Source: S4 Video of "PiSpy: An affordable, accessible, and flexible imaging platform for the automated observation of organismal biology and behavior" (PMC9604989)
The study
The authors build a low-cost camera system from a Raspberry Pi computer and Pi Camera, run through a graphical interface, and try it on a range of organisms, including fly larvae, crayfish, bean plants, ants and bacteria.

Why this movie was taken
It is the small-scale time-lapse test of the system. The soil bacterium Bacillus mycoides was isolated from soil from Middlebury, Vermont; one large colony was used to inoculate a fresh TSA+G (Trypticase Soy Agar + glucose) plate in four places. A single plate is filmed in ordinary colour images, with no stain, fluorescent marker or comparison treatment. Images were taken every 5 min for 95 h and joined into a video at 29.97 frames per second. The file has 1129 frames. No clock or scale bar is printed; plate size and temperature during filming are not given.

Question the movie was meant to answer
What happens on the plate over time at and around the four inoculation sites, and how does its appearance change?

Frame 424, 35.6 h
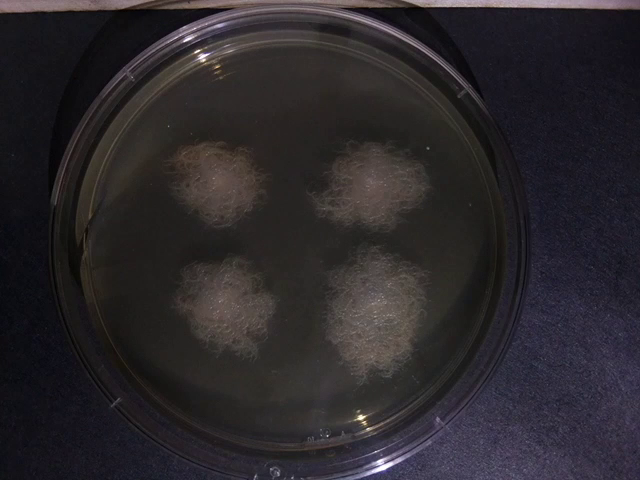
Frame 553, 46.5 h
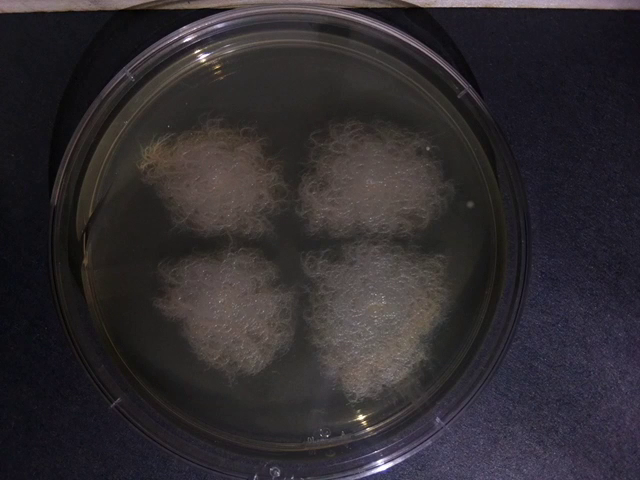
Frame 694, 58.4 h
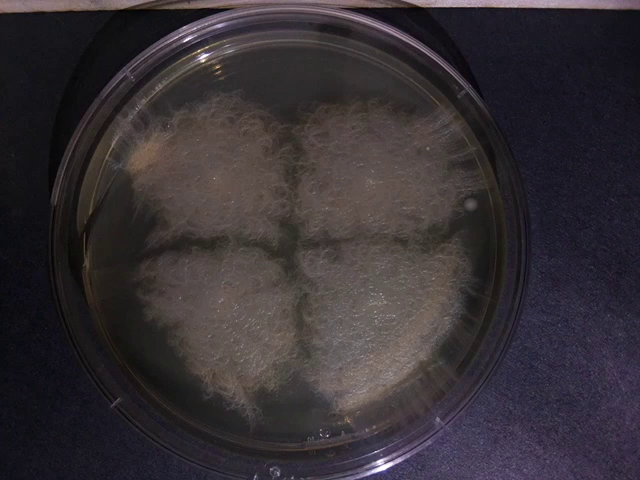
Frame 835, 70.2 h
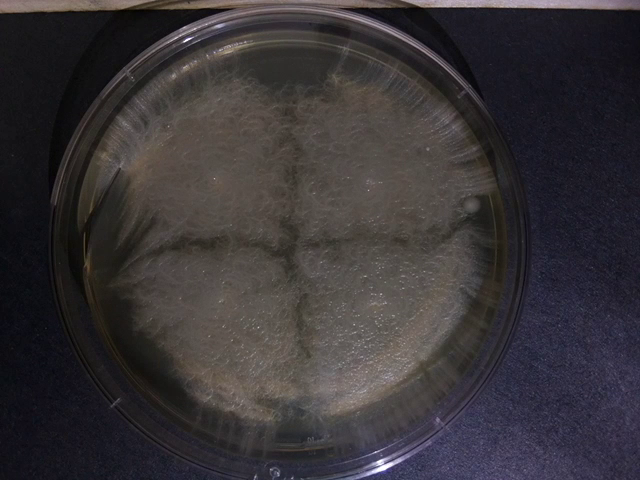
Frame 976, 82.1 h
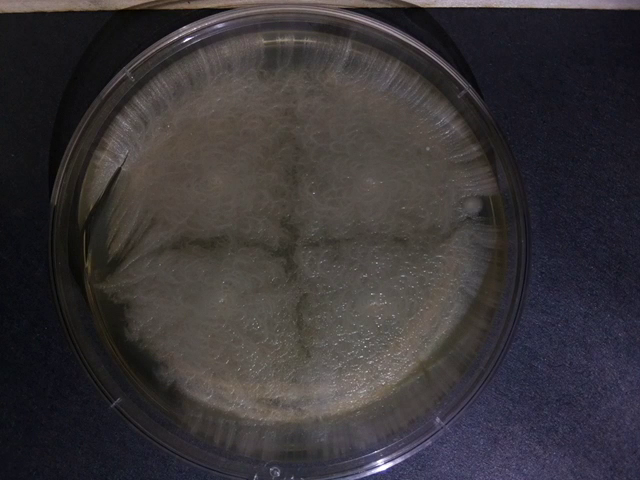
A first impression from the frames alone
Sister colonies keep durable seams in the interior, while later-meeting outer margins close. Seen: facing fronts of upper and lower sisters slow before contact (about 35.6 to 46.5 h). Side-to-side fronts stop at near-contact (about 50 to 54 h). The resulting dark cross is still legible at 95 h. Over the same period the same colonies go on growing elsewhere, and the notch below the lower pair and the notch beyond the upper pair fill later (about 58 to 94 h). Known: sibling colonies of other Bacillaceae relatives can stop short of each other through depletion or secreted inhibitors. Inference: the restraint is local and depends on contact history or geometry, not on plate-wide exhaustion. A simple rule that later meeting means more depletion predicts the opposite of the joined outer margins. The background does not predict seams.

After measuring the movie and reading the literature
Touching sister bacterial colonies leave thin seams
On one plate, four colonies of a soil bacterium grew into each other and left a lasting cross of thin, but not bare, growth between them, which fades out at the plate edge along the vertical line but not along the horizontal one.

This is one plate, with no repeat, no single-colony control and no chemical test, so what follows is seen once and its cause is untested.

Four inocula taken from one Bacillus mycoides colony spread as hairy mats and meet, leaving a dark cross. The cross is real. The plate does not drift, and 100 of 115 positions along the seams end below the range found inside mats. The four-way centre is among the thinnest places (15 of 15 positions). Shading before arrival is 0.4 grey levels at the median and 3.9 at worst, against a deficit of about 10-25 in most of the interior.

Three parts of the first account need correction. First, the seams are thin, not empty: 99 of 100 arm positions keep brightening after both flanks are reached, filaments enter, and interior seams level off at about 60-70 h. Second, slowing before contact is clear in only 1 of 4 pairs, depends on the detector in 2 and is absent in 1. Third, outer ends close on 2 of 4 arms, the vertical ones. There the seam weakens with later meeting (rho 0.72 and 0.60, shift p 0.037 and 0.048), and the notches fill on the agar about 10 h before the wall zone brightens. The horizontal arms show no such trend (0.32 and 0.00); one ends in bare agar, the other at a probable contaminant colony.

That the restraint is local is a reasonable inference, since two notches fill after interior seams level off. That simple depletion predicts the opposite is not: at 1 of 5 diffusion settings, a small depletion simulation made the centre thinnest and later-meeting outer ends densest. The other four settings did not, so the model shows only that depletion is possible. An inhibitor model gave thinner ends at the one setting that formed seams. The left arm, thinnest midway, fits no simple rule. The movie cannot separate depletion, a secreted inhibitor and thin packing of curled filaments.

The paper prints the cross in Fig 2D at 60 h without comment in its text on the bacteria; Fig 1 and the manual add nothing. The nearest known result is Bradyrhizobium in the same four-colony layout: inward arrest, continued outward growth and a populated low-density zone. Related boundaries are known in E. coli, B. subtilis and H. pylori. I found none for B. mycoides. What is left as new is the species and the uneven seam: an ordinary new case of a known kind.

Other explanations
1. Secreted self-inhibitor or lethal factor (about 30%). For: shown by experiment in Bradyrhizobium in the same four-colony layout (PMC11896636). Against: where my accumulating-inhibitor model formed seams, outer ends were thinner (1 informative setting of 5; the others gave no seam or overall arrest), unlike the vertical arms. Not excluded.
2. Physical abutment, with curled filament bundles packing thinly at contact (about 15%). For: curled tips at seams, little or no slowing in most pairs, and B. subtilis colonies that abut rather than mix (PMC8522905). Against: does not by itself explain the thin four-way centre.
3. Shadow or uneven light (about 5%). Against: pre-arrival shading 0.4 median, 3.9 worst, versus about 10-25 in most of the interior. For: the lower-right mat is glossy and brighter, so comparison between arms is approximate.
4. Outer closure only a wall reflection (less than 5% for the two vertical ends): agar brightens about 10 h before the wall zone.
5. Plate-wide exhaustion alone (less than 10%). Against: 2 of 4 notches fill after interior seams level off. For: the lower-left free margin also slows to about 0.4-0.7 px/h after 70 h with no sister nearby, so some general slowing exists.

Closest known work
NEAREST: PMC11896636 (opened), Bradyrhizobium: identical colonies in a four-colony setup leave a low-density but populated zone; four colonies strengthen it; inward expansion stops while outward expansion continues; nutrient addition did not rescue it, and a diffusible antagonist is reported. Same layout and outcome; differs in species and in swimming soft agar. Left as new here: only the species (rhizoid, chain-forming B. mycoides on TSA+G) and the uneven strength of the seam along its length, on one plate.
PMC10978900 (opened), E. coli and six other bacteria: zones between same-strain colonies, attributed to an inhibitor; it reviews Paenibacillus sibling killing and B. subtilis borders.
PMC8522905 (opened), B. subtilis: a sibling demarcation zone that later closes, abuttal rather than mixing, nutrient (iron) limitation said to suffice, four-colony plate shown. Closest genus; differs in that its seam resolves.
PMC12114501 (opened), H. pylori: gaps in soft agar, independent of nutrient level, needing quorum sensing.
PMC3855686 (opened), B. mycoides filament orientation under force; the passages read do not deal with colony seams.
PMC7824750 (not opened; abstract), Marinobacter, non-lethal sibling inhibition.
Searches naming B. mycoides showed no paper on seams between its sister colonies; the search covers titles and abstracts only.

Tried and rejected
A check: first front tracker ran past the midline and merged colonies; post-contact values discarded, replaced in a check by a midline-limited tracker with brightness and texture detectors. A check failed for memory. No drift and no exact repeats between consecutive kept frames. My earlier statement that shading was at most 1.4 levels came from a few patches; along whole seams the worst is 3.9. The ordinary p values of a check were too small; shift-based ones are 0.037 and 0.048. 'Later meeting gives a thinner seam' fails on the vertical arms, but the reverse rule fails on the horizontal arms. Models without depletion, or with none of its diffusion, gave no seam. Inhibitor settings in a check were too weak to act and say nothing.

